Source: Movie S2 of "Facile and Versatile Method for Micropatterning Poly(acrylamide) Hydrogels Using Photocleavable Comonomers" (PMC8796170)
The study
The authors make soft poly(acrylamide) gels containing light-sensitive caged amines, use UV light to uncage chosen areas, attach small cell-adhesive ligands there, and test how cells behave on the resulting patterns.

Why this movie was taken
To test whether such gels can be used for traction force microscopy, in which beads embedded in an elastic gel serve as position markers for its deformation. Live cells, most likely primary human dermal fibroblasts (the movie's own caption does not name them), are on a gel of about 2 kPa patterned with lines of an α5β1 integrin-selective ligand. The adhesive line itself is not labelled in the frames. Red: 200 nm fluorescent beads in the upper layer of the gel (confocal). Grey: transmitted light, showing the cell. Left: overview, scale bar 20 µm. Right: apparently an enlarged view of the lower end of the same cell, without its own scale bar. Printed clock 0 to 9 min; 10 frames, so about 1 min apart.

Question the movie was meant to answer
What do the cell and the beads around it do over time on a line pattern, and where, if anywhere, do the beads shift?

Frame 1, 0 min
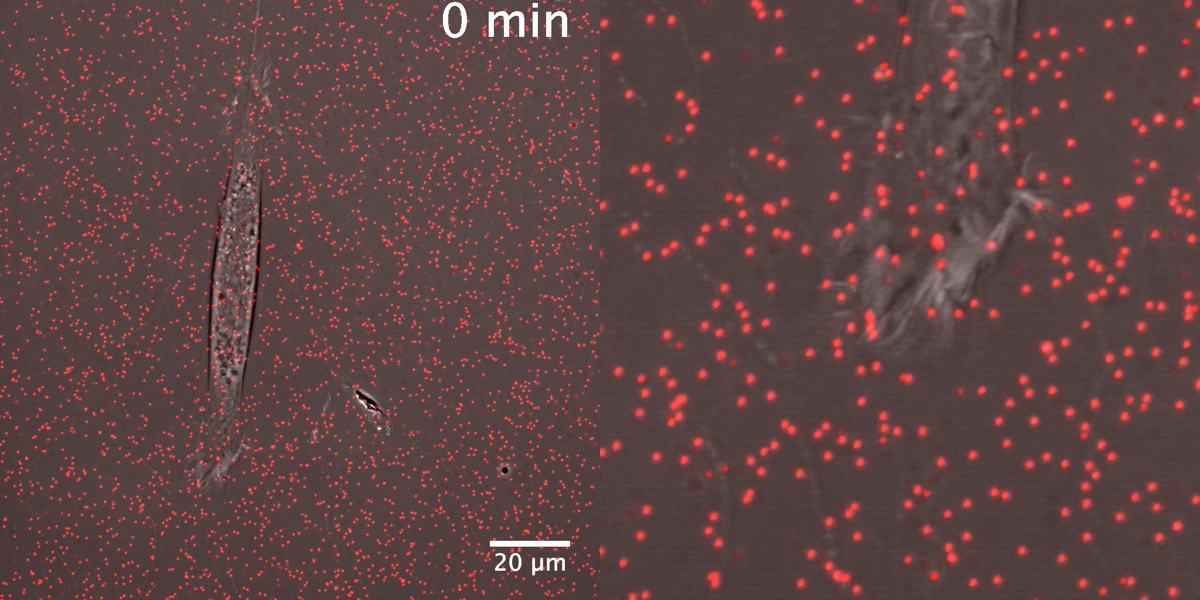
The cell, probably a dermal fibroblast, is strongly polarised into a spindle, as expected when adhesion is restricted to a narrow track. It spans roughly 110 µm but is only about 12 µm wide at its thick, granular body, and it thins at both ends, with a fine process continuing beyond the upper one. The ligand line is not labelled, so its alignment with the cell's long axis is inferred.

On such a line, α5β1 integrins should bind the ligand and couple it through adaptor proteins to actin. Myosin II pulling on that actin, together with actin's rearward flow, would then drag the gel toward the cell centre. At about 2 kPa the gel is soft enough to yield measurably, and the embedded beads report that strain. In elongated fibroblasts, traction usually concentrates at the two ends.

The lower end is where the enlarged view looks: the cell spreads there into a thin, folded sheet with a frayed margin and fine projections, consistent with an actin-rich ruffling lamella, though a retracting, wrinkled edge could look similar. Beads lie beneath and around it, but one frame without a relaxed-gel reference cannot reveal force. Any pre-existing tension is hidden; only changes from now on will show as bead shifts.

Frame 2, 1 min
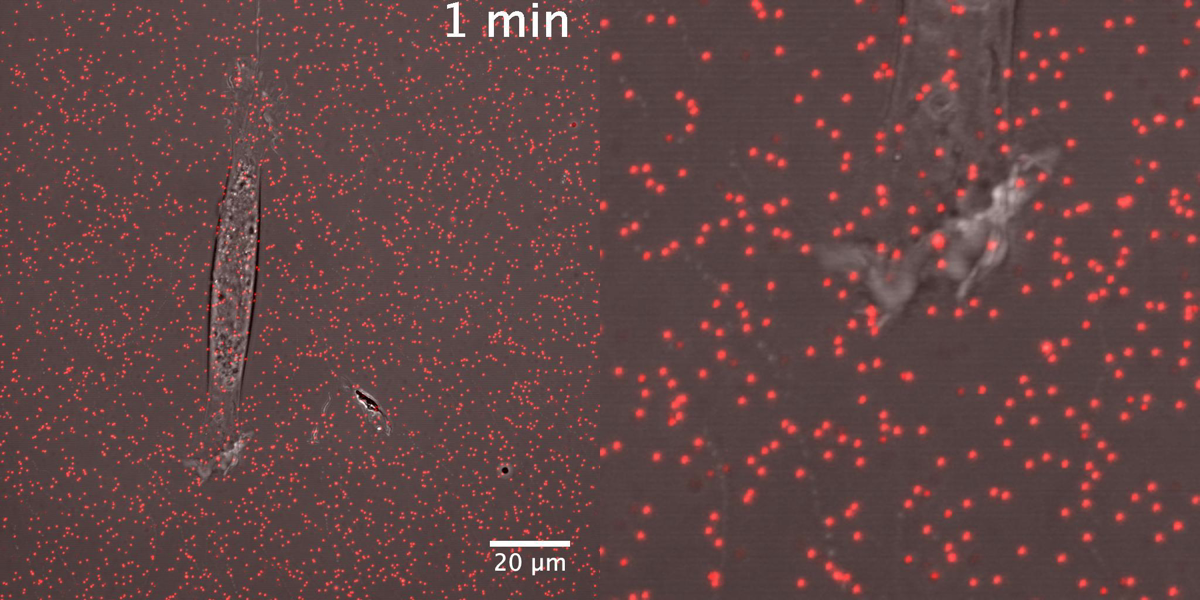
The cell remodels its lower end and, over the same minute, pulls on the gel at both ends. The fine, fringed margin that trailed outward at 0 min has drawn back and gathered into thicker, brighter folds, while broader lobes now stick out on both sides. This favours active ruffling: membrane driven by actin assembly probably lifts and folds back where it fails to hold adhesion, though partial retraction contributes.

Beads under and just beyond one flank of the lower tip shift toward the cell body by roughly 0.15 to 0.3 µm, and two beneath its inner part by nearly 0.4 µm. The shift fades with distance and far beads stay put, so the gel is strained locally. The upper end mirrors this: beads under and ahead of its thin tip move inward by up to about 0.3 µm, while those just behind move outward by 0.1 to 0.2 µm. Opposed inward pulls at the two ends fit a cell under actomyosin tension, presumably anchored through α5β1. Beads beneath the brightest lower folds hardly move, so conspicuous ruffling does not itself mark strong new traction. The body stays still.

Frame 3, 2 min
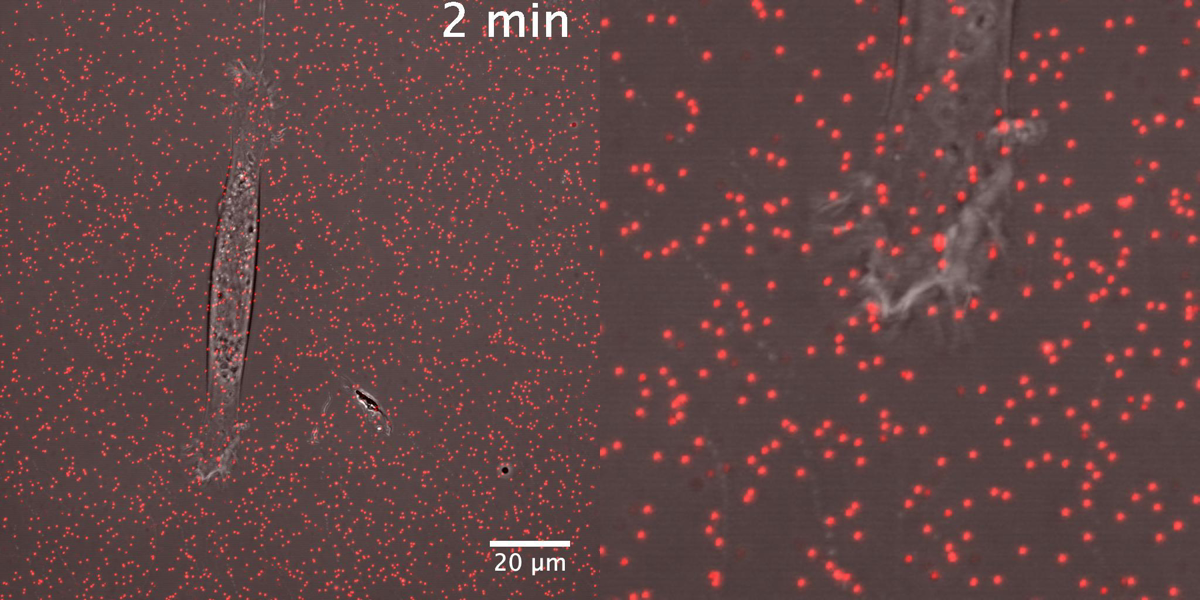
The cell's lower end now works as two mechanically opposite halves. On the flank that pulled before, beads under and beyond the tip move further toward the body, mostly by 0.1 to 0.2 µm and up to 0.3 µm farther in, so α5β1-linked actomyosin pull is probably still building, though a little more slowly. On the other flank, beads move away from the body, mostly by 0.1 to 0.3 µm and one or two by about 0.5 µm, while distant beads stay put. That looks like elastic recoil: adhesions there are probably weakening or letting go, releasing tension stored before filming or during it. A redistribution of load across the tip could give the same pattern. The upper end keeps pulling: beads under its tip move inward by 0.1 to 0.4 µm and those just behind outward by up to 0.3 µm.

The heavy folds on the relaxing flank have thinned, leaving a small ruffle beside the body. A continuous scalloped margin now joins the former lobes, with fine spikes beyond it. These may be new actin-based projections, since little membrane was visible there a minute ago, but retraction fibres remain possible. The body stays still.

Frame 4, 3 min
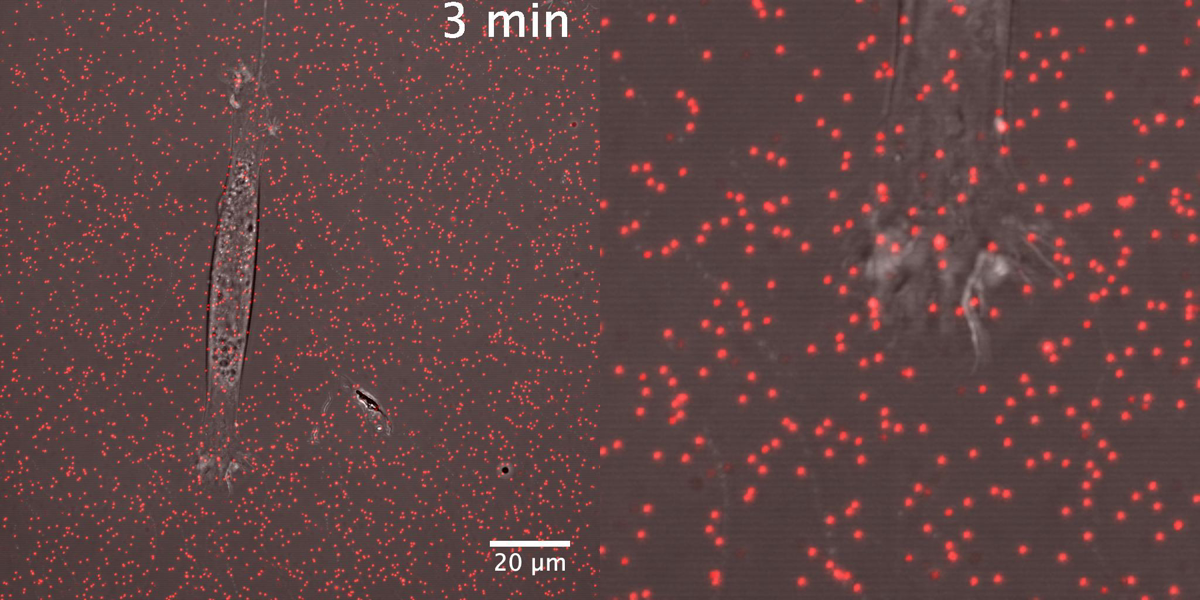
The cell now pulls inward across most of its lower tip, so the two opposed halves of a minute ago act together. Beads on both flanks shift toward the body by roughly 0.1 to 0.2 µm, fading to almost nothing farther out. One bead on the formerly relaxing flank moves about 0.4 µm, nearly undoing its earlier excursion. That reversal argues against lasting detachment there: integrin adhesions probably slipped and re-engaged, or new ones took up actomyosin load.

Nearer the body, beads across the thin region behind the tip move the other way, outward by about 0.1 to 0.2 µm. The gel between is therefore squeezed. Inward pull at the tip alone would not push them outward, so adhesions behind are probably letting go, or the region is contracting on itself. The upper end shows the same pairing: beads under its tip move inward by about 0.2 µm and those behind outward by 0.2 to 0.4 µm.

The scalloped margin gives way to a bulky fold on one flank and a long lengthwise fold on the other. Straight fibres, probably filopodia or retraction fibres, fan out beyond the re-pulling flank. The upper end refolds; the body stays still.

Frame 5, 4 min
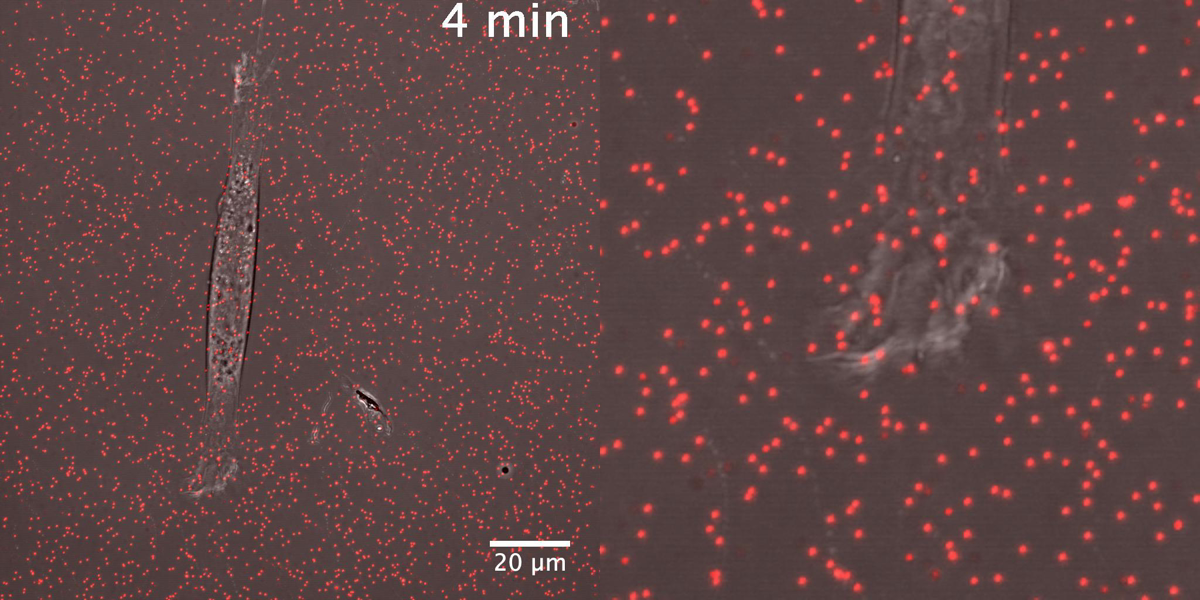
The cell spreads its lower tip forward while pulling harder on the gel beneath it. A broad ruffled margin now crosses the tip, reaching roughly 3 to 4 µm farther out on the flank that pulled first, probably through new actin assembly. Beads under that flank and the tip's centre shift toward the body by about 0.1 to 0.25 µm, many also slightly toward the cell's midline. Beads just beyond the margin follow, and distant ones stay put. Protrusion and inward traction therefore coexist, as expected if integrin adhesions resist actin's rearward flow and myosin pull.

The other flank adds little, its outer beads staying nearly still. Its fan of fibres and long fold have disappeared without clear gel recoil, so they probably carried little load. Beads across the thin region behind the tip again creep outward, by about 0.1 µm, so the gel is still being squeezed between tip and body.

At the upper end, beads under the tip move inward by about 0.1 to 0.2 µm, but those behind nearly stop, so the outward motion there pauses. This end narrows as its side ruffles withdraw; the body stays still.

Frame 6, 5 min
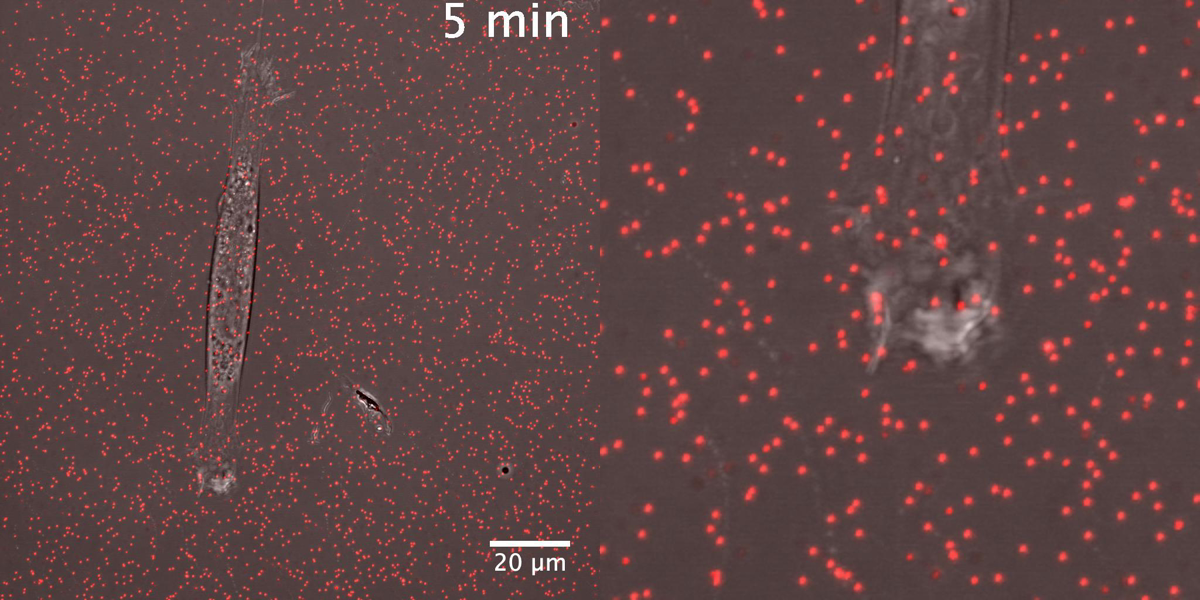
The cell withdraws its spread margin but keeps its grip on the gel. On the flank that pulled first, the outermost membrane draws in by roughly 4 µm toward the midline, leaving a short, straight remnant, while a thick bright fold gathers at the tip's centre. If that margin had been bearing most of the load, the gel should have recoiled outward. Instead, beads under the tip's centre shift another 0.2 to 0.3 µm toward the body, beads on this flank about 0.1 to 0.2 µm, and distant beads stay put. The withdrawn sheet was therefore probably weakly attached, while integrin adhesions farther in still transmit actomyosin pull. The other flank adds about 0.1 µm. Behind the tip, beads keep creeping outward by about 0.1 µm.

Fine projections appear on both sides behind the tip with little bead movement beneath them, so they probably bear little force.

The upper end pushes out a fringed, one-sided fan several micrometres long, probably actin-driven ruffling. Beads under its tip move inward by 0.2 to 0.3 µm, but a few just behind, which had been moving inward, now turn outward by 0.1 to 0.2 µm. The gripping zone there is probably moving toward the tip. The body stays still.

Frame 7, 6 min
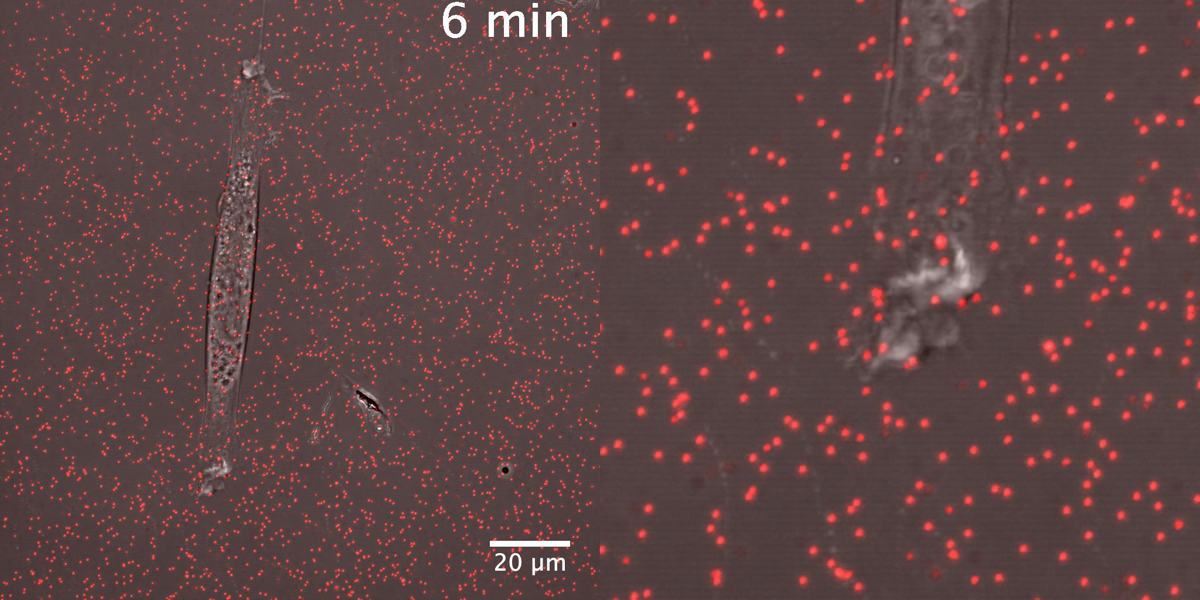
The cell tightens its pull on the first-pulling flank while its ruffles fold back toward the body. Beads under and just beyond this flank shift another 0.2 to 0.3 µm or so inward, one small cluster perhaps slightly more. Central beads shift about 0.15 to 0.2 µm and those at the other flank about 0.1 µm, while distant beads stay put. Load therefore keeps building, as expected if integrin adhesions hold against actomyosin pull. On the same flank, beads farther in that were dragged strongly toward the body until 4 min have now almost stopped, so the pull is concentrating nearer the tip. The upper end keeps pulling inward at its tip by about 0.2 µm, with beads behind it moving outward by a similar amount.

The central fold becomes a crescent several micrometres closer to the body, moving far more than the gel, so it is probably a loosely attached ruffle carried rearward. A folded lobe with pointed projections replaces the straight remnant. The fine side projections vanish without recoil, supporting their low load.

Ring-like outlines in the thin region behind the tip, similar to ones visible there from the start, may be macropinosomes formed by closing ruffles, though this is unproven. The upper fan collapses into a compact knob with a side strand; the body stays still.

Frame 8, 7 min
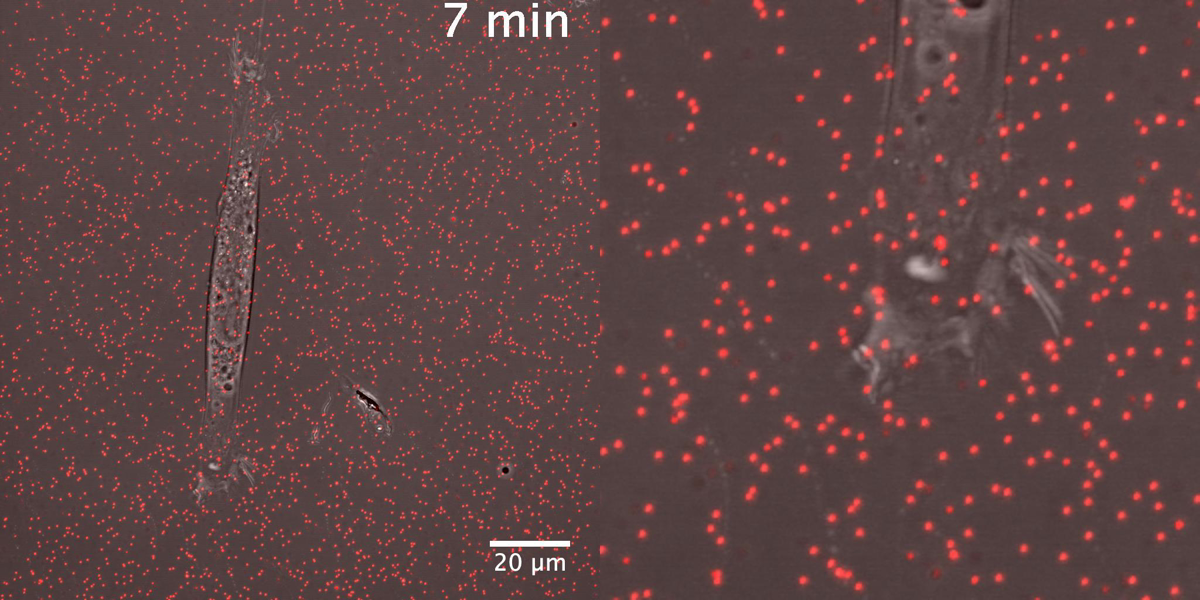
The cell re-spreads its lower tip while its grip tightens only on the flank that pulled first. Beads there shift another 0.1 to 0.35 µm toward the body, the largest also toward the midline. Central and other-flank beads barely move, and distant ones stay put. Integrin adhesions on this flank are therefore probably still taking up actomyosin load as strongly as before, but more locally. Just behind them, beads once dragged toward the body now move about 0.1 to 0.2 µm toward the tip. Adhesions there have probably let go as load passes to ones farther out. At the upper tip, beads again move inward by up to about 0.3 µm.

The thick crescent shrinks to a compact remnant without gel recoil, supporting its reading as a loosely attached ruffle. A thin sheet now spans the tip, and a fan of straight ribs reaches roughly 6 µm out from the other flank, where little membrane was visible before. This suggests extending actin bundles, as in filopodia or a ribbed ruffle. Beads beneath move outward by under 0.1 µm at most, so the fan bears little inward load.

Behind the tip, dark-centred round bodies replace the rings, compatible with macropinosomes, though focus could contribute. The upper knob reopens into frilled ruffles; the body stays still.

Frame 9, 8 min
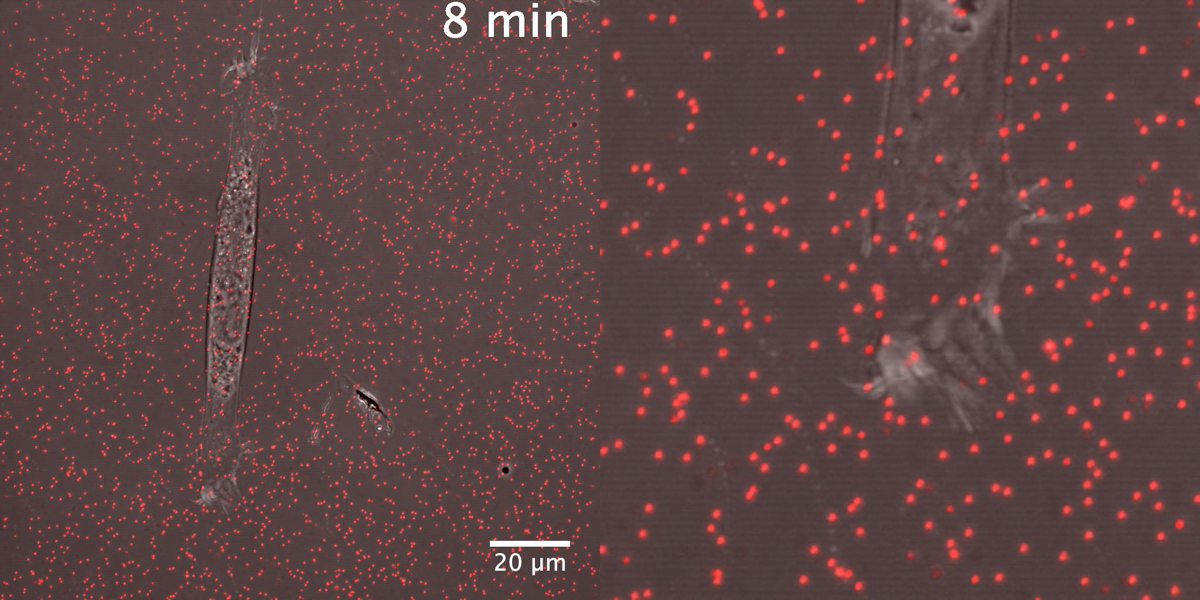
The cell sustains its pull on the first-pulling flank while shifting protrusion toward the tip's centre. Beads beneath and just beyond that flank move another 0.15 to 0.35 µm toward the body. Central beads just ahead of the tip follow by about 0.1 µm, those on the other flank hardly move, and distant ones stay put. Load is therefore still building or being reinforced there, presumably through integrin adhesions that hold against actomyosin pull. Farther in on the same flank, two beads continue to recoil toward the tip, by about 0.1 and 0.3 µm. At the upper end, beads under the tip move inward by 0.1 to 0.3 µm, and those just behind outward by 0.1 to 0.2 µm.

The membrane folds into a bright ruffle over the pulling flank, and straight ribs, probably actin bundles, project several micrometres beyond the tip's centre. The other flank's fan is gone, leaving forked projections nearer the body. Its beads do not recoil, which supports the low load inferred for it. The crescent remnant has also disappeared without recoil.

The largest round body in the thin region is no longer visible where it was; a macropinosome could have moved or shrunk, but focus may explain this. The upper end raises straight ribs beside its fine process; the body stays still.

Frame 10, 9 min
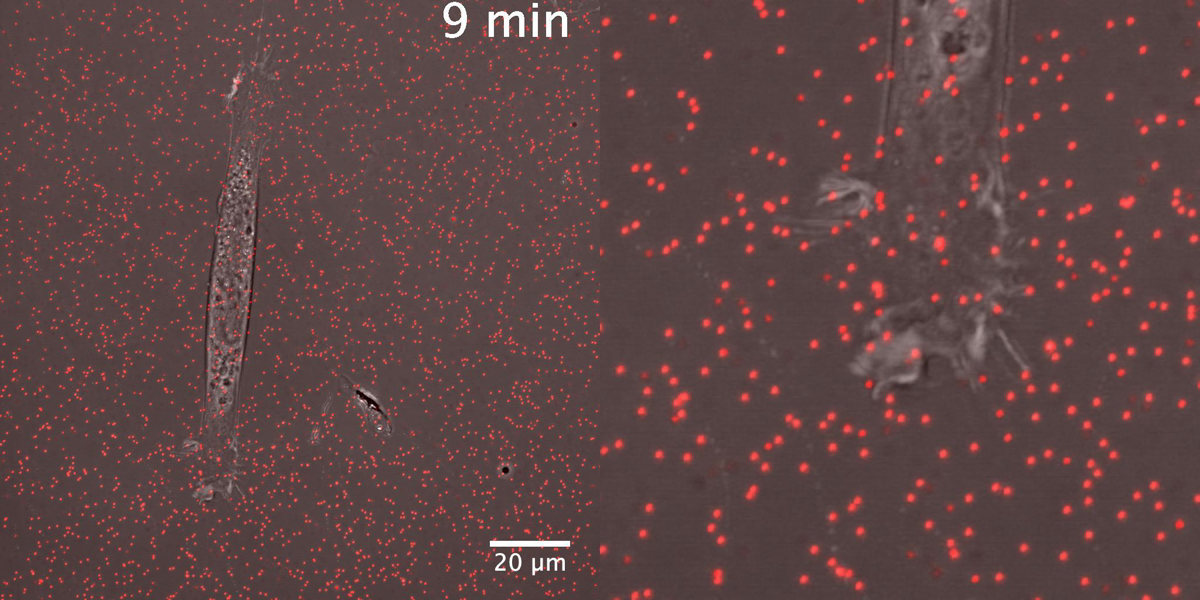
The cell keeps pulling inward on the first-pulling flank as its ruffles rearrange. Beads beneath and just beyond that flank shift another 0.15 to 0.25 µm or so toward the body; central beads follow by about 0.1 µm or less, while the other flank and distant gel barely move. Integrin adhesions there probably still hold against actomyosin load.

Slightly nearer the body on this flank, the two recoiling beads move another 0.2 to 0.3 µm toward the tip, the third minute in a row. Sustained motion in that direction favours adhesions there having let go over a brief slip. At the upper end, beads under the tip still move inward, by about 0.1 to 0.3 µm.

Beside the recoiling beads, a ruffled fan about 5 µm long and straight fibres reaching about 8 µm emerge. Beads under the fan hardly move, so it bears little load. The central ribs shrink to a few straight fibres and the other flank's fork withdraws without clear recoil. The upper ruffles gather into an elongated fold along one side, leaving faint ribs. The body stays still, though dark-centred bodies at its lower end sit slightly farther into the thin region.

Without a relaxed-gel reference, these shifts show changing traction, not total force.

